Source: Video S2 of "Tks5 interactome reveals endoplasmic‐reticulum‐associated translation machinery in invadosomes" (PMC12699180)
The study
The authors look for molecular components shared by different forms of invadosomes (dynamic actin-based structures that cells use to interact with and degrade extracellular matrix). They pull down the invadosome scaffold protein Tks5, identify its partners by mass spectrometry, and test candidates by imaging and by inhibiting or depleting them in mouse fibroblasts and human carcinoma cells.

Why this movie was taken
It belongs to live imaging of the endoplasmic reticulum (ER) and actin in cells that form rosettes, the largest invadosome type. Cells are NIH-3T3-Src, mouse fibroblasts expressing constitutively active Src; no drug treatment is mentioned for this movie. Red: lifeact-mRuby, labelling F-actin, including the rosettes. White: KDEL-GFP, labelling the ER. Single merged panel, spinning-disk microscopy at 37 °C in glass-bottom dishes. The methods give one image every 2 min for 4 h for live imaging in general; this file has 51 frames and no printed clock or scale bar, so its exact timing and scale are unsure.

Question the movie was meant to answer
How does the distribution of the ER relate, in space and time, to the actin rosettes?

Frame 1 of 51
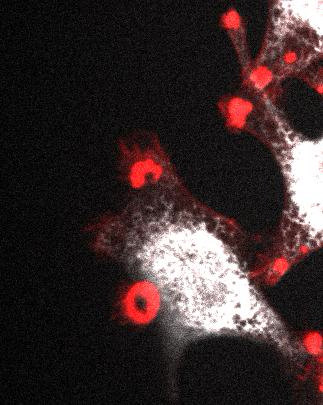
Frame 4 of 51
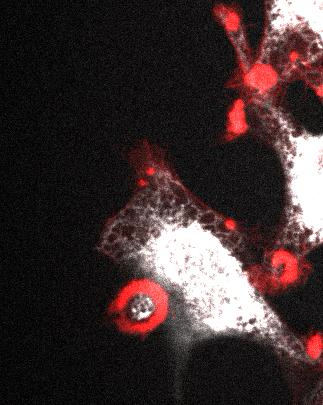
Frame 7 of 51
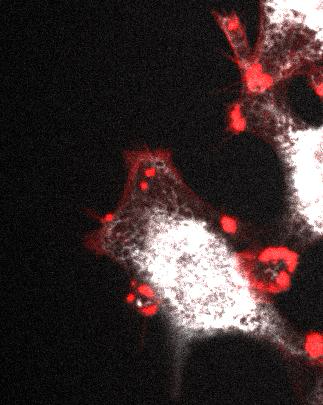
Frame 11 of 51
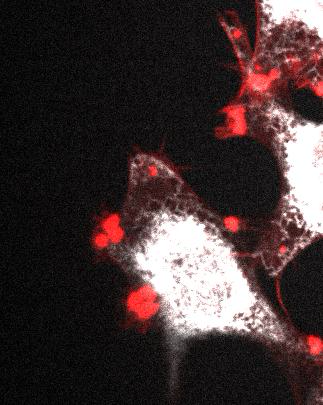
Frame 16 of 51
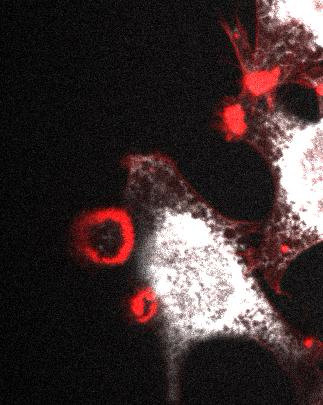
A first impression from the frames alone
Two fixed rosette sites in one cell take turns, roughly in antiphase. Seen: the tip carries a crescent at 1-2, a rosette at about 25-33 and a reforming cluster/ring at 49-51. The shoulder carries a rosette at about 12-16 and again at about 38-46. Handovers are close in time: the shoulder dissolves by 18 and tip clusters appear at 19-21; the tip breaks up at 33-35 and a shoulder cluster is present at 35-36; the shoulder is gone by 48 and the tip reassembles at 49. The first left-flank rosette also collapses at about 7 as shoulder puncta start growing. Each site recurs after roughly 25-30 frames. Inference: sites may compete for a limited pool of actin, Arp2/3, Tks5 or membrane tension, giving a relaxation-oscillator behaviour that the notes describe only as separate events. Only about two cycles in one cell are visible, so chance is a real alternative.

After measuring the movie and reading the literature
Actin rings at three sites take turns
In one Src-transformed fibroblast, three sites at the cell edge repeatedly built and lost large actin rings, and after each of four large collapses the other two sites gained ring actin, although strongly in only six of eight comparisons and for reasons that were not tested.

Two tests are missing: dissolving one rosette to see whether another starts early, and counting many cells. Neither can be done with these files, and the one movie that could repeat the result did not do so clearly. What follows is a confirmed description of one cell with an untested cause.

Rosettes are large rings of invadosomes, the actin structures with which cells dig into matrix. The central Src-transformed fibroblast makes them repeatedly at three edge sites: tip, left shoulder and left flank. Tip and shoulder do alternate, as the first reader said. The shoulder peaks at frames 15 and 45 with the tip empty; the tip peaks at frame 31 with the shoulder empty. The flank is a third partner that overlaps both, so this is not a simple two-site antiphase.

The strongest evidence is that the summed ring area varies less than independent sites would: 0.14-0.30 of the expected variance, at every threshold tried, p=0.0002-0.019. After 4 of 4 usable collapses both other sites gained area; six of eight gains were large and two small. An earlier drop at the tip, frames 1-3, had no such response and was outside the event test.

Several results go the other way. The site-by-site event test is not significant, and a site outside the central cell changed as much at the same collapses. One of three mixed-cell triplets also gave a low p. In three of four hand-overs the receiving site turned before the donor peaked, so collapse need not be the trigger. The total is not constant. In Video S1 only 2 of 12 surrogate tests fall below 0.05, and its four largest rosettes show no compensation, although one rosette there grows as its neighbour collapses.

I put within-cell coupling at about 0.5 and chance at about 0.4. A limited pool of actin or regulators, membrane tension and edge mechanics all remain possible; ruffling at the next site around the time of breakup fits more than one. An oscillator cannot be judged from one full interval at one site.

The source paper uses Video S2 to show ER arriving before actin. Fig. 5D appears to plot the tip of this cell alone (inference); the other sites are not discussed in the passages read. The nearest known case is circular dorsal ruffles in 3T3 cells, which recur at fixed places under a proposed limited resource; G-actin exchange between neighbouring podosomes has been modelled. What remains new is the exchange between separate rosettes in one cell.

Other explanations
1) Independent rosettes of similar lifetime alternating by chance, about 0.4. For: one selected cell, four collapses, slow traces; 1 of 3 mixed-cell triplets tested also gave low p (tip with A and E, ratio 0.36, p=0.025); upper-arm site responds as strongly; S1 mostly non-significant. Against: total-variance test in the central cell, p=0.0002-0.019.
2) Mechanical coupling through the cell edge or membrane tension, about 0.2 (part of the 0.5). For: diffuse ruffling at the shoulder at f31-34 and at the tip at f45-47, around the time the donor ring breaks; receivers turning early. Against: no tension or adhesion readout; untested.
3) ER delivery switching between sites, about 0.08. For: the paper links ER to rosette start and collapse. Against: the ER proxy is negatively correlated with local actin at lag 0 (tip -0.78, shoulder -0.69, flank -0.62), largely since rings exclude the ER network. At the shoulder ER 6-8 frames earlier correlates positively (0.40-0.67), which partly favours ER leading; at the tip it does not (-0.28, -0.11). Proxy limited by saturation and thickness.
4) Cell-wide pulse dissolving all rosettes, about 0.02. Against: other sites gain at the four collapses.
5) Artefact of drift, focus, display or splicing, below 0.05. Against: no jump or trend in frame differences; rings are seen forming and breaking. The upper-arm response means a field-wide influence is not fully excluded.

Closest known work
Nearest, PMC4289068 (opened): circular dorsal ruffles in NIH 3T3 X2 fibroblasts re-appear periodically at the same position in confined regions, and a limited resource (possibly actin) is proposed. Same: recurring actin rings under a supposed limit. Differs: dorsal ruffles, faster, not invadosomes; exchange between separate sites not seen in passages read.
PMC10202956 (opened): immune-cell podosome clusters, model in which G-actin freed by shrinking podosomes feeds neighbours. Differs: neighbouring single podosomes; distant pairs generally uncorrelated.
PMC5765046 (opened): rosettes in Src-transformed NIH3T3; de novo assembly, fission, median de novo lifespan 204 min. No alternation in passages read.
PMC6586355 (opened): actin networks competing for a limited protein pool; beads and yeast.
PMC5481797 (abstract only): mass-conserving model of dorsal ruffles.
PMC12699180: source paper.
Left as new: one cell in which separate invadosome rosettes exchange area over time; mechanism open.

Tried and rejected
Clean two-site antiphase: rejected, the flank is a third overlapping site.
Collapse as strict trigger: not supported, receivers often turn first.
Constant total: rejected.
Growth-rate correlation: weak (-0.29, p=0.12 tip-shoulder; 0.02, p=0.48 tip-flank; -0.25, p=0.06 shoulder-flank).
Site-by-site event test: not significant; upper-arm control similar in size.
Other cells in the main movie: membership uncertain; two sites probably of the right-hand cell give ratio 0.50, p=0.039, lost on adding more sites (p=0.14, 0.21); 1 of 3 mixed-cell triplets is also low.
S1: raw p=0.077, detrended p=0.045 by shifts, and 0 of 6 site subsets significant; 2 of 12 surrogate tests below 0.05.
Flank turning points: 7 found, of which 3 (f7, f17, f33) coincide with collapses and f46 comes just before one; f4, f39 and f44 do not.

